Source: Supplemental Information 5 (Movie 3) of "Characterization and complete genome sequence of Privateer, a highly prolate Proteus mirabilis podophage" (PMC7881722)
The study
The authors isolated a phage, Privateer, from wastewater sludge and characterised its growth on the bacterium Proteus mirabilis, its particles, its proteins and its genome.

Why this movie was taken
It complements bulk-culture measurements by following one infected cell. P. mirabilis strain ATCC 35659 was infected at a multiplicity of infection of 3. A 1.5 µl sample was placed on a slide under a coverslip and observed between 60 and 80 min after infection, with a 100x oil-immersion objective on an inverted microscope. The image is greyscale transmitted light, apparently phase contrast (not stated), with no fluorescent marker. Single panel. The number at lower left is the clock, taken to be in seconds and starting at 0 when recording began, not at infection. Scale bar 5 µm.

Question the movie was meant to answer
Does the appearance of an individual infected cell change during the recording, and if so, when and how?

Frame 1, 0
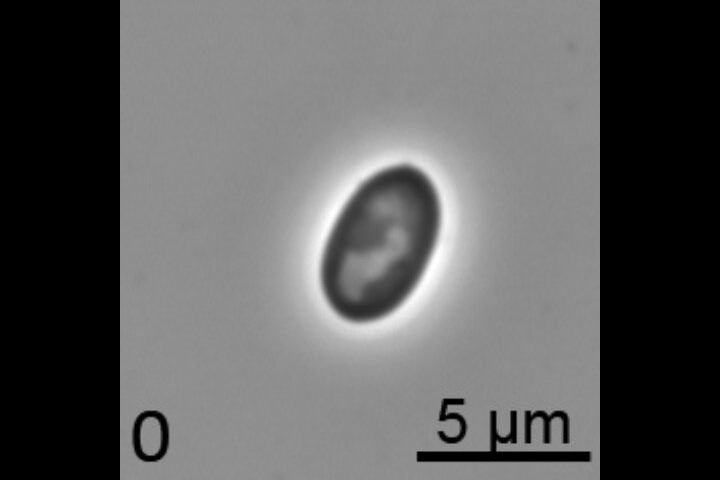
Proteus mirabilis is a Gram-negative rod, usually under 1 µm wide, that holds its shape because a thin peptidoglycan wall, backed by the outer membrane, resists turgor. A lytic phage injects its DNA and turns the host's ribosomes and precursors to making new virions. In phage lambda, holin then opens the inner membrane at a set time, endolysin cuts the peptidoglycan and spanins disrupt the outer membrane (PMC10865782). The recording, begun 60-80 min after infection, asks whether and how this cell's appearance changes.

The cell is already an ovoid, about 4.8 µm long and 2.8 µm wide. Its wall has probably lost the ability to hold a rod shape, through endolysin cutting or earlier disturbed wall synthesis; one frame cannot separate these. Rounding is not obligatory: another infected cell in this study is still a rod, about 7.5 by 2.2 µm, when it bursts. Both routes are known in E. coli, where most T7-infected cells round, commonly to a prolate form, before lysing and most T4-infected cells do not (PMC8289217). The envelope still keeps most of the contents in, since the cell remains much darker than the medium, as a protein- and ribosome-rich cytoplasm does in phase contrast. Its outline is unbroken and smooth apart from a small blunt point at one pole. The paler, irregular interior regions hold less dense material, perhaps DNA-rich zones that exclude ribosomes, whether host nucleoid or replicating phage DNA. Individual virions are too small to see here, so infection is inferred from the protocol and the rounding.

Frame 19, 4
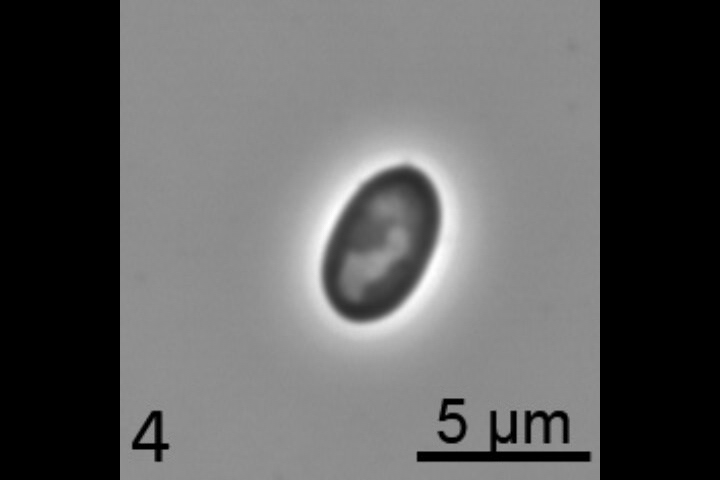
The cell holds steady over these four seconds: its envelope neither stretches further nor gives way, and the cytoplasm loses no detectable density. Length, width and the smooth outline stay the same, so whatever rounded the rod is not proceeding at a visible rate now, and the weakened envelope still balances the pressure on it. The absence of leakage rules out a large breach, but not small membrane lesions that would pass ions while keeping proteins and ribosomes inside.

The paler interior regions also keep their shape and place. Small molecules and free proteins would mix across a cell this size within seconds, so these regions are probably held together as a phase or structure, which fits DNA-rich zones but would equally fit a membrane-bound, fluid-filled space.

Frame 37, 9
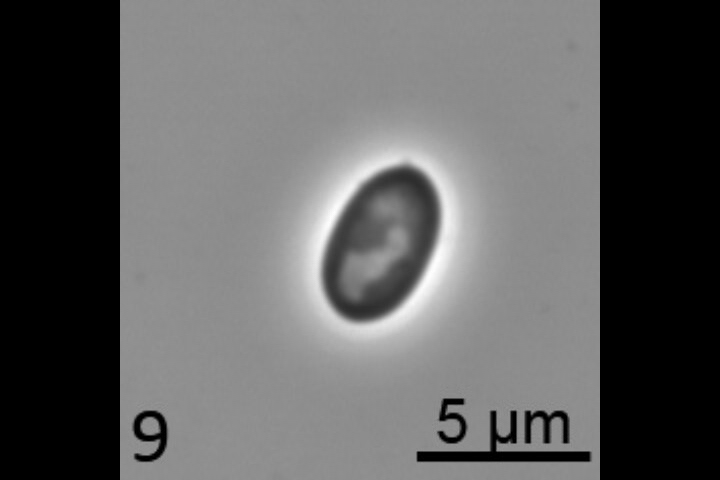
The cell still holds its contents and shape, with its ovoid outline and pale interior regions essentially unchanged from clock 4 to 9; the outlined area rises by only about 0.4%, too little to call a swelling from this interval alone. The rounding therefore happened earlier, and the envelope carries its load almost without creeping. In other phage-infected Gram-negative cells, the final burst takes seconds or less once the envelope fails, so this cell has probably not entered that step. A slow loss of wall strength, or an outer membrane holding alone after the wall is cut, would look much the same until failure.

The small blunt point at one pole is the exception. Its tip pushes slowly outward, by roughly ten nanometres since clock 0, and darkens the halo just outside it, without leaking. Such steady local growth suggests that the envelope is yielding at this pole, perhaps as a starting bleb over thinned wall, rather than that the point is only a fixed remnant of the old rod pole.

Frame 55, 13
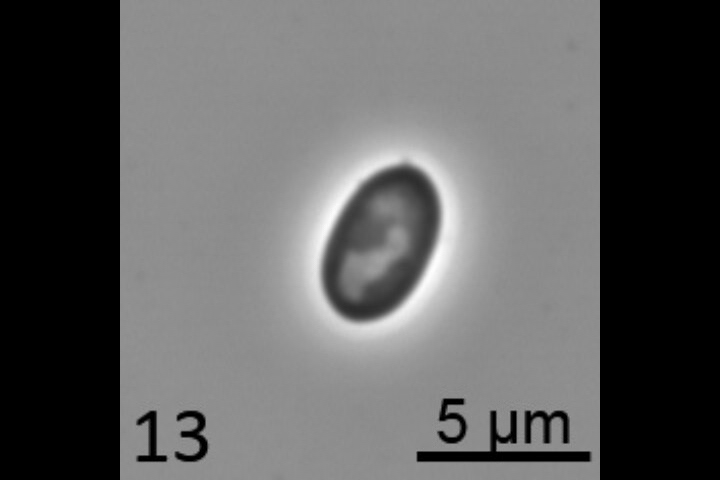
The envelope keeps yielding slowly at the blunt-pointed pole: from clock 9 to 13 the point becomes a clearer small cone, its tip advancing by perhaps another ten nanometres while its base stays dark and joined to the cell. Dense cytoplasm may therefore be entering the cone, which fits a local push of turgor against weakened wall. The rest of the cell changes far less. Its outlined area has risen by about 1% since clock 0 and its cytoplasm has lightened very slightly, a trend that fits slow swelling as the wall gives, although it is small enough for a slow focus drift to contribute. Nothing leaks visibly, and there is still no sign of the final burst.

The cell does not drift or turn noticeably, so it is probably stuck to the glass or lightly held between slide and coverslip. A 1.5 µl drop under an ordinary coverslip would spread to a film only a few micrometres thick, comparable to this cell's width. Some flattening could therefore add to its apparent breadth, although it would hardly turn a thin rod into this ovoid, so a weakened or disturbed wall remains the likelier main cause.

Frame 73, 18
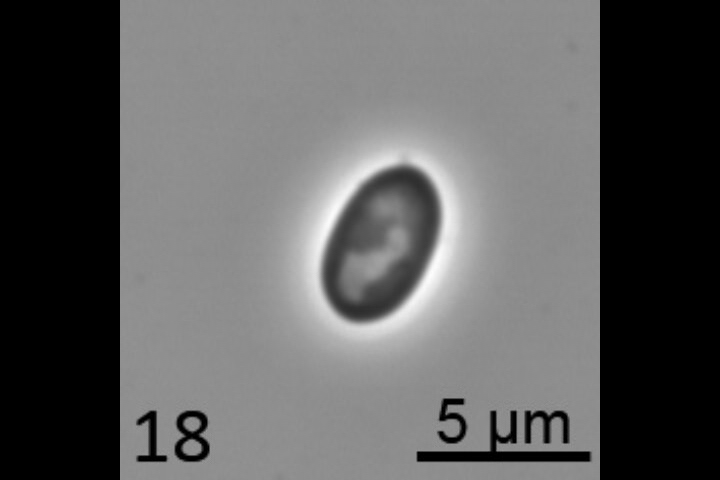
The envelope at the blunt-pointed pole changes abruptly. The cone grows until clock 15, then between 15 and 16, within about a quarter of a second, its dark base withdraws by some 0.03 µm into a rounder pole and leaves only a faint grey nub just outside. The outline elsewhere and the dust on the slide keep their contrast across this step, so a focus shift is unlikely and the event is probably a real local snap. The dense cytoplasm that had reached into the cone appears to have pulled back while an outer layer stayed behind, as when inner membrane separates from a small outer-membrane bleb; the shedding of a tiny vesicle that remains attached would look similar. Either reading makes this pole a local weak spot.

The rest of the cell keeps its dark cytoplasm and pale interior regions, and its outlined area continues to creep up, by about 0.6% from clock 13 to 18. The bulk of the contents is therefore still retained, and the final burst has not begun.

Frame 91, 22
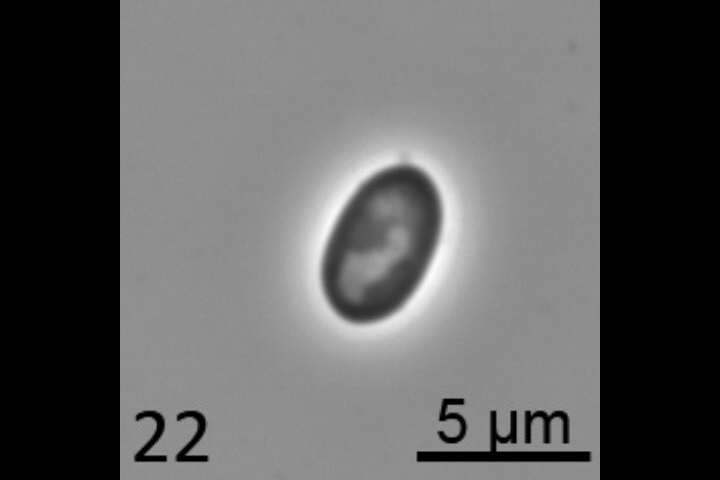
The cell still holds its contents from clock 18 to 22, and the final burst has not begun, but its envelope keeps giving slowly. The ovoid is now about 1% longer and 1.6% wider than at clock 0, roughly 0.05 µm each way, and its cytoplasm is slightly less dense, most of the outline's advance falling on the flank away from the bulge of pale interior. This fits water entering behind a weakening wall, although slow focus drift could mimic part of it; another infected cell in this study swells in the same way, and more strongly, before it bursts.

The small grey nub at the pole stays where it was, just outside the rounded end, slightly easier to see but hardly larger. A free vesicle a few tenths of a micrometre across would diffuse more than its own width within a second, so the nub is probably still attached to the cell or stuck to the glass beside it. Its persistence shows that the change at clock 15-16 was a step to a new stable state rather than flicker. If it is an outer-membrane bleb, it is not filling with dense cytoplasm, which suggests that the barrier beneath it still holds at this pole.

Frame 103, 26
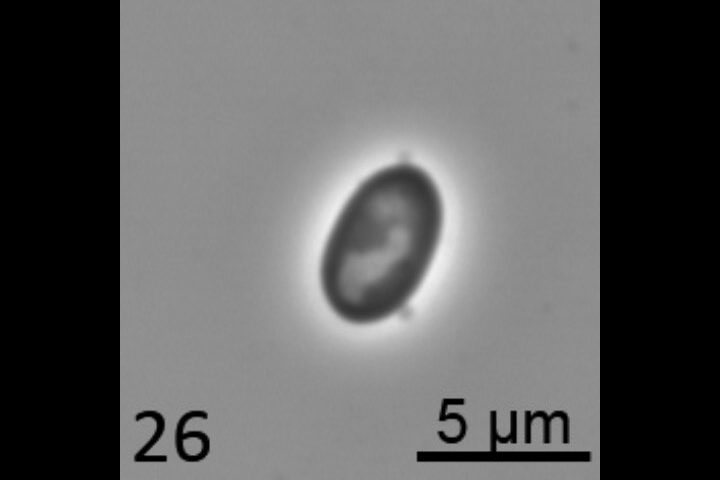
The envelope now appears to be giving way locally at a second site. A small grey nub emerges on the cell's flank near the opposite pole, just measurable at clock 22, visible at 23 and a few tenths of a micrometre across by 26. It enlarges in place against the envelope, which fits a bleb of outer membrane pushed out where the wall beneath is weak or cut, probably by endolysin. A particle from the medium would more likely have drifted in at full size. Membrane blebs also form on intact E. coli infected with T4 or T7 but not on uninfected controls (PMC8289217).

The first polar nub also becomes clearer, and the cell's dark rim and halo weaken in a step between clock 24 and 25. About one second is missing from the recording there, and dust on the slide changes contrast too, so a focus shift explains part of that step, though not the flank nub's growth before it. Two sites changing within seconds make a progressive envelope failure more likely than a purely local defect.

Both nubs stay pale, and the ovoid outline, dark cytoplasm and pale interior regions persist, so no bulk release is visible. Slight leakage of contents cannot be excluded.

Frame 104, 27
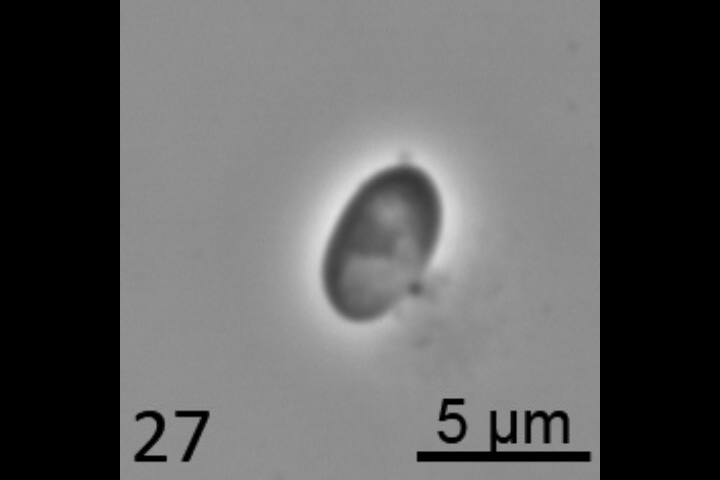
The envelope has now ruptured, and the cell is lysing. Within about a quarter of a second the flank by the newer nub opens over roughly 1-2 µm, and a faint, granular cloud spreads about 3 µm into the medium from there. The dense cytoplasm just inside is lost, so the pale interior now reaches the breach, while the rest of the cell also pales slightly. Residual turgor probably drives this outflow once the weakened wall and outer membrane fail. Virions may be leaving too, but they cannot be seen.

Elsewhere the envelope keeps its curved outline and much dense material stays inside, so the cell does not disintegrate all at once. The small dark body at the opening could be extruded cytoplasm or a folded flap of envelope.

The break beside the flank nub supports that site as a weak spot. The polar nub remains unruptured, so my leaning toward widespread failure now looks too strong: the decisive break is local. In phage lambda, too, contents usually escape explosively through a single opening, though most often at a pole (PMC10865782).

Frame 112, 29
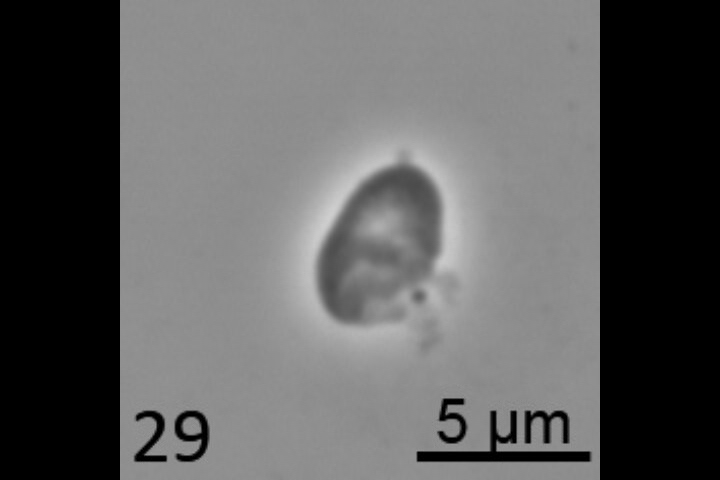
The breached cell slows its outflow but keeps deforming under load. During clock 27 the breach widens toward the near pole and the fine cloud thins into the medium, as small particles and soluble proteins would. By 28 the clumps outside barely move, so flow through this opening has largely stopped. The clumps are probably membrane pieces or cytoplasm tangled with DNA, and they may be plugging the gap. The small dark body moves about a quarter of a micrometre from the edge and then rests, which fits an extruded droplet or vesicle better than an attached flap.

The envelope then bulges. From 28 to 29 the flank opposite the breach moves outward by about 0.15 µm, faster toward the end, and the flank bordering the breach moves out almost as far, while the far pole stays put. The straight, angular look of the flank above the bulge follows from this. A cell that had lost all its pressure should not widen, so part of the interior is probably still pressurised behind a plugged or resealed opening, taking up water against a wall that is yielding; elastic spreading of a cut wall is an alternative.

Inside, grey material moves into the pale zone by the breach, the pale region in the other half widens and the remaining cytoplasm lightens. The polar nub is unchanged.

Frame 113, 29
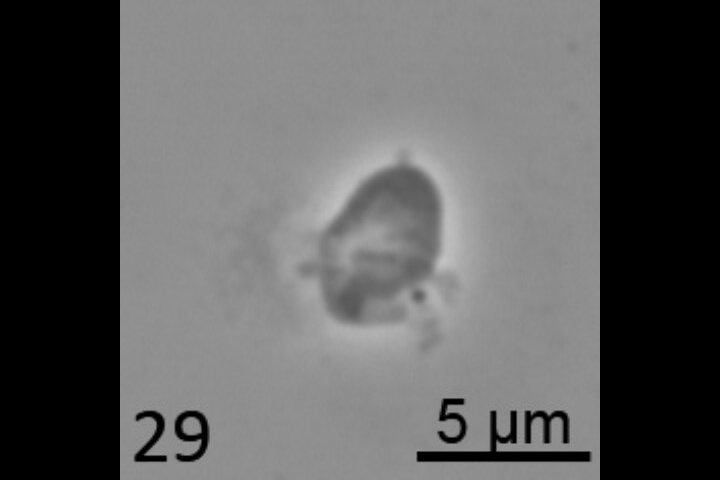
The envelope has failed at a second site, on the bulging flank opposite the first breach, and a new burst of contents escapes there within about a quarter of a second. A diffuse cloud reaches about 3 µm into the medium, and a clump roughly half a micrometre across lies just outside. The dense cytoplasm along that flank is lost, so the pale interior now extends to a thin edge, drawn back from the bulge and probably residual envelope around a narrow opening.

The break comes just where the flank had been pushed out, and its speed and one-sidedness suggest that pressure behind the bulge drove the flow. The debris and dark body at the first breach hardly move, which supports the view that this opening was plugged by gel-like cytoplasm and DNA, or that membrane had sealed off part of the interior.

Two separate ruptures revive the idea of widespread wall weakening, consistent with endolysin. The rest of the cytoplasm pales, but dense material remains at both ends, and the polar nub stays unruptured.

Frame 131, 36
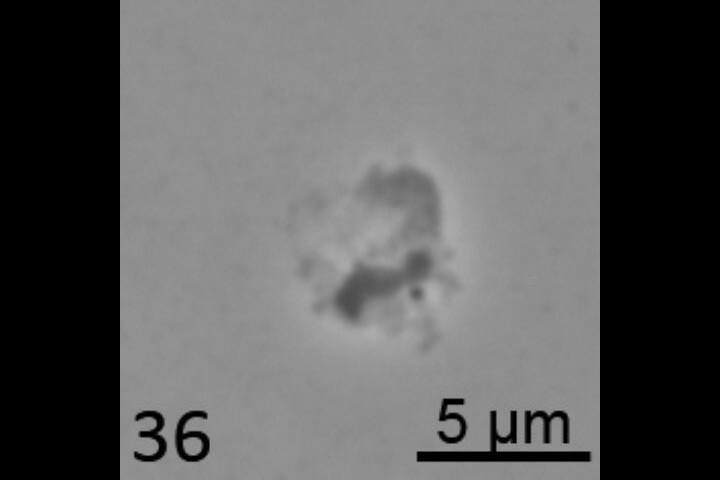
The cell loses its integrity as a single compartment, and lysis moves from bursting to slow disintegration. Between clock 29 and 30 the second breach opens along most of its flank. The earlier cloud thins into the medium, as soluble proteins and ribosomes would, while a faint granular haze stays about 1 µm outside the former edge, probably membrane fragments and DNA-tangled cytoplasm. The narrow opening there lasted only for its first moment.

Two remnants are left: a pale cap at the far pole and a dense band at the near end, joined by clock 30 to a rounded body. The cap keeps its curve, probably from leftover wall. It is still smooth at 32 but notched and grainy when the record resumes at 35, after a gap of about 2.5 s, so how it broke was not seen. The near pole's edge also breaks into small pieces from 31. The dense band and its body darken over the first second or so after the burst, as if material drew together, although the fading halo adds to this, and then barely change. They are probably gel-like cytoplasm or material enclosed by resealed membrane. The rounding favours a membrane-bounded droplet, but does not prove it.

The polar nub fades without visibly bursting. Any virions released remain below resolution.

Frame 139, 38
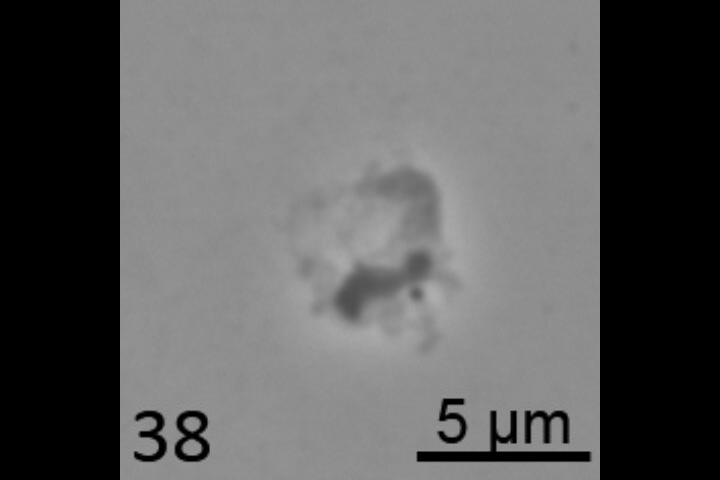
The lysed cell is now a nearly static ghost, losing material slowly from the far-pole cap. From clock 36 to 38 the cap's end beside the second breach thins and pales, and some grains between the cap and the dense band fade, while its outer curve holds. This fits loosely held cytoplasm dispersing from a remnant still shaped by leftover wall, although the change is small.

The dense band and its rounded body stay unchanged some eight seconds after taking shape. Free proteins would diffuse out of an open remnant this size within about a second, so a resealed membrane or cross-linked gel probably holds this material. The surrounding fragments and the small dark body also stay put; free particles of that size would wander micrometres in two seconds. They are probably tethered by DNA or membrane strands, or stuck to the glass, so the dark body's earlier separation may not have been complete.

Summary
A lytic phage uses its host to make virions, then breaks the envelope to release them. In phage lambda, holin, endolysin and spanins act in turn on the inner membrane, wall and outer membrane (PMC10865782). This cell was already an ovoid, about 4.8 by 2.8 µm, at clock 0, so its wall had probably been weakened earlier. Its envelope held the dense cytoplasm for about 26 s but was not idle. The outline crept outward by 1-2% in length and width by clock 22. A small cone at one pole grew until 15, then snapped back within a quarter of a second to leave a pale nub. A second nub grew on the flank from about 22 to 26. At 27 the envelope ruptured beside the flank nub, and contents escaped. From 28 to 29 the opposite flank bulged by about 0.15 µm, and during clock second 29 it burst too. Most of the cytoplasm was lost by 30, and by 38 a thinning cap, a dense band and nearly immobile fragments remained. Residual turgor probably drove both bursts, with diffusion afterwards.

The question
Yes: the cell's appearance changes, and this movie shows clearly when and how for one cell. From clock 0 to 26 it swells and pales only slightly, apart from the nubs (frames 0, 13, 26). It ruptures at 27, has lost part of one flank and bulges on the other by 29 (frame 29), bursts again within that second, and is a pale, fragmented ghost by 38. Each rupture takes about a quarter of a second or less. The 139 frames at four per second last about 34.8 s, which fits the 34-s caption; about 1 s near clock 24-25 and 2.5 s between 32 and 35 were not recorded. The answer is partial in three respects: the rounding preceded the recording, the time after infection is known only to within about 20 min, and one cell cannot give typical timing. Phage-induced lysis is the likely cause, but virions are invisible and none of the three single-cell movies is an uninfected control.

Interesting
1. The nub on the flank preceded rupture there by about 5 s, whereas the polar nub never visibly burst. Nubs may be outer-membrane blebs over wall gaps, only some of which fail. In a companion movie an ovoid infected cell likewise grows a flank bleb, to nearly 1 µm in about 8 s, and bursts beside it; in the other, a rod bursts without a visible nub. Confidence is moderate for the flank and low for the pole. Test: label outer membrane and peptidoglycan, and image many cells at higher speed.

2. The second rupture came about 2 s after the first, on the opposite flank, which had bulged outward during the last second before it. Pressure may have persisted because cytoplasm or resealed membrane plugged the first breach. The sequence and the bulge are clear, but the cause is a guess. Test: combine a membrane dye with soluble cytoplasmic GFP, and vary medium osmolarity.

3. A dense band and rounded body persisted for about 8 s after most cytoplasm left, and dense clumps also remained in both companion cells. They may be resealed membrane or a DNA-protein gel, perhaps trapping virions; in T4- and T7-infected E. coli, shattered membrane quickly reseals into vesicles (PMC8289217). Persistence is clear, identity unknown. Test: stain DNA and membrane, add DNase, tag the capsid and image for longer.

